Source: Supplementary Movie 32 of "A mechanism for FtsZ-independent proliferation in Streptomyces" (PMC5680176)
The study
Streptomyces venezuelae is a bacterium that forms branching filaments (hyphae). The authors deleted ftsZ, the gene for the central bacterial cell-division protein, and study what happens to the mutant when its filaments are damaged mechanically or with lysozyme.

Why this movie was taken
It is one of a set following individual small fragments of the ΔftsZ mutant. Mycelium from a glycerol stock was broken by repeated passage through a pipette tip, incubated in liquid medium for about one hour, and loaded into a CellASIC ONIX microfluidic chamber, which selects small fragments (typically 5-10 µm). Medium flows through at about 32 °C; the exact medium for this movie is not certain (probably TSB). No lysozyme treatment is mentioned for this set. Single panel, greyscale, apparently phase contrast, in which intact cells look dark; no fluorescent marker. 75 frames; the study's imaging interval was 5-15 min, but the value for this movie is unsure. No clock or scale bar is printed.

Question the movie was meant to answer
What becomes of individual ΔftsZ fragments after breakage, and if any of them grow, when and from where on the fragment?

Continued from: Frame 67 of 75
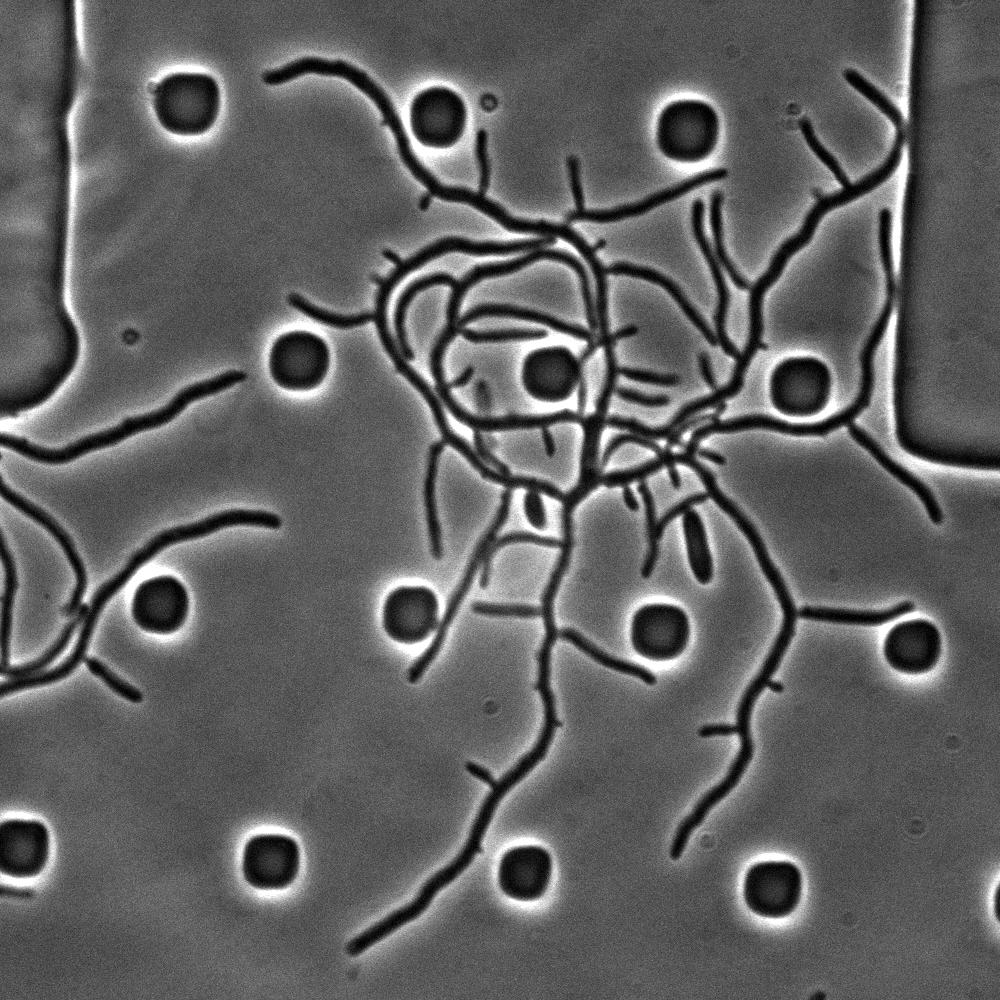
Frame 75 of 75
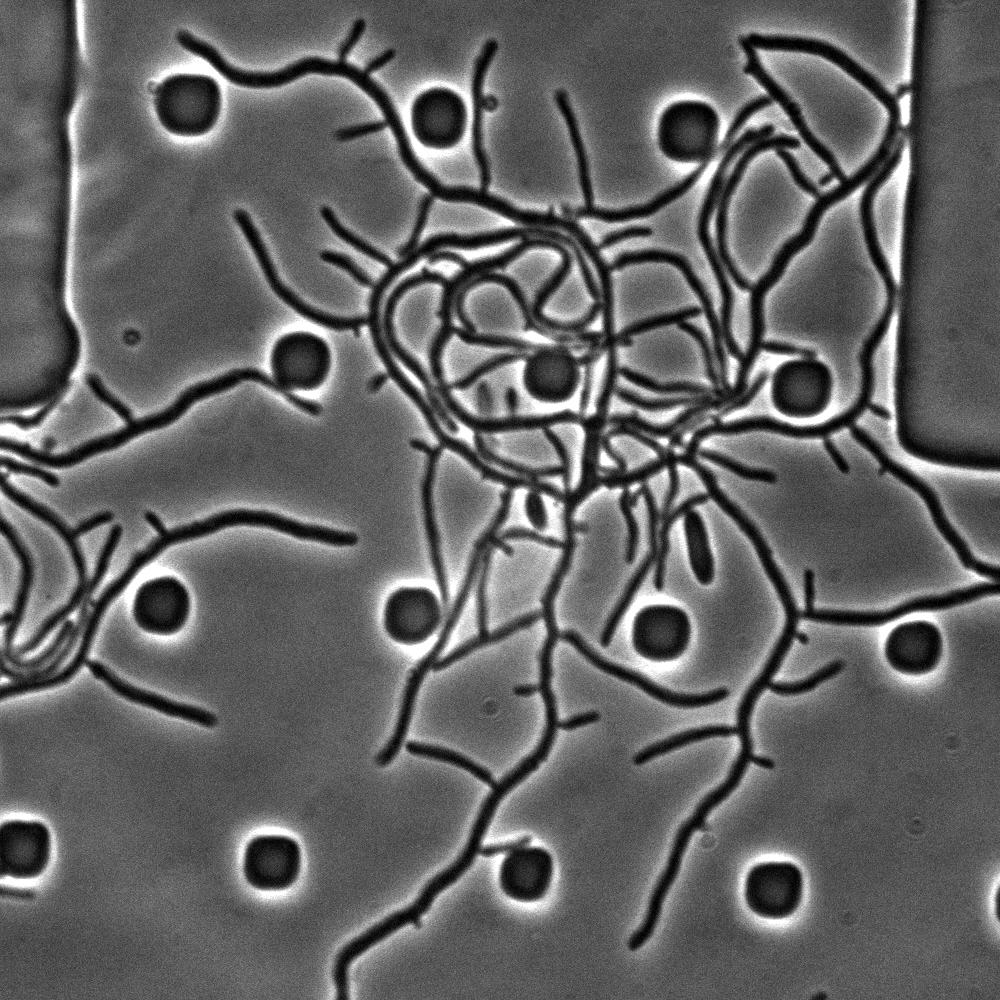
The surviving mycelium ends the movie still growing and branching, but crowding now deforms its interior. The outer tips advance steadily, several reaching or crossing the field edge, while many former stubs become long branches and new ones emerge well behind the tips.

Near the core, the branch whose tip is lodged against a neighbouring arm bows into a steadily higher arch. A second hypha, running down beside the longest arm, meets another branch's base around frames 69–70; its shaft then swings away from the arm and folds into an S by frames 72–75. These are existing shafts, so they are probably buckling: a tip pinned against other hyphae keeps adding wall, and turgor-driven growth pushes the older wall sideways. Extra wall inserted along the shaft could also contribute. The folded hyphae stay dense, so the wall withstands this without visible leakage. Other tips still cross or follow one another with no evidence of fusion.

The neighbouring hypha that had stalled nearest the post extends again and starts a side branch, so its growth was only paused. The smooth rod never sends out a tip.

Thus one fragment built a branching mycelium without FtsZ, from several sites near both ends. Retaining cytoplasm was not enough, and how it sealed remains unseen.

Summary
*Streptomyces* hyphae grow by inserting wall at their tips and multiply growth sites by branching. In ΔftsZ, a sheared fragment must keep its cytoplasm without FtsZ-dependent cross-walls and have at least one working tip. The imaging interval is uncertain (5–15 min), so times are frame numbers; the movie spans roughly 6–18 h.

Of four fragments fully in view, one loses its density between frames 2 and 3, consistent with lysis, one is pale from the start, and one dense rod never grows. The fourth is already lengthening from its narrow end over frames 1–5, then extends a nearby side projection and, by frames 8–10, the swollen opposite end. Four arms lengthen by frame 21, six by frame 31 and seven by frame 41, while the old core barely changes length. Leading tips more than double their speed between frames 11–21 and about frame 50, then hold steady while branching spreads from about frames 43–48. Total length therefore rises almost exponentially, doubling roughly every 11–12 frames from frame 21 to the end. The hyphae stay phase-dark, so turgor and cytoplasm synthesis evidently keep pace without FtsZ. DivIVA probably organises these tips, but it is not labelled here.

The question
The movie answers this partly. Individual ΔftsZ fragments can regrow, but fates differ: one of four grows, one lyses after looking intact, one stays dense but arrested, and one stays pale. The survivor is growing within the first five frames, so it restarted during or soon after the hour or so before imaging. Frames 1, 11 and 21 show new hyphae arising near both ends rather than from its middle, and frames 41–75 show that this growth is sustained.

The exact delay after breakage is unknown. We also cannot tell which ends were broken, or whether the narrow end or projection was already a tip or branch. Phase contrast does not reveal the seal; internal membranes that can block diffusion in *Streptomyces* hyphae without cross-walls are one candidate (PMC4909990). Four fragments cannot give a survival rate.

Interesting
First, the survivor's first six tips cluster near its ends, while the middle of the core stays quiet. Curved membrane or damaged wall there might recruit DivIVA, or old branch sites might be reused. This is not a general rule: in Supplementary Movie 33, apparently of the same kind, a smooth rod sends out its first tip from mid-side at about frame 11, before either end. DivIVA-fluorescent protein and a wall-synthesis label, imaged from before breakage, would separate these explanations.

Second, the smooth rod here keeps its density throughout without sending out a tip, even as active hyphae surround it, so local conditions permit growth. Its outline enlarges only slightly (about 6% longer and 10% wider by frame 57). It may lack DNA, membrane potential or a tip complex, or be dormant or dead. The arrest is certain; the cause is not. DNA, membrane-potential and DivIVA reporters would help.

Third, interior hyphae bow from about frame 67 and one folds into an S from frame 70, without visible leakage. Each follows a tip being stopped by another hypha, so growth against obstacles probably buckles them, though lateral wall growth could contribute. I am moderately confident. Pulse-labelling old wall would show whether folded shafts lengthen, and varying the spacing between hyphae and posts would test confinement.

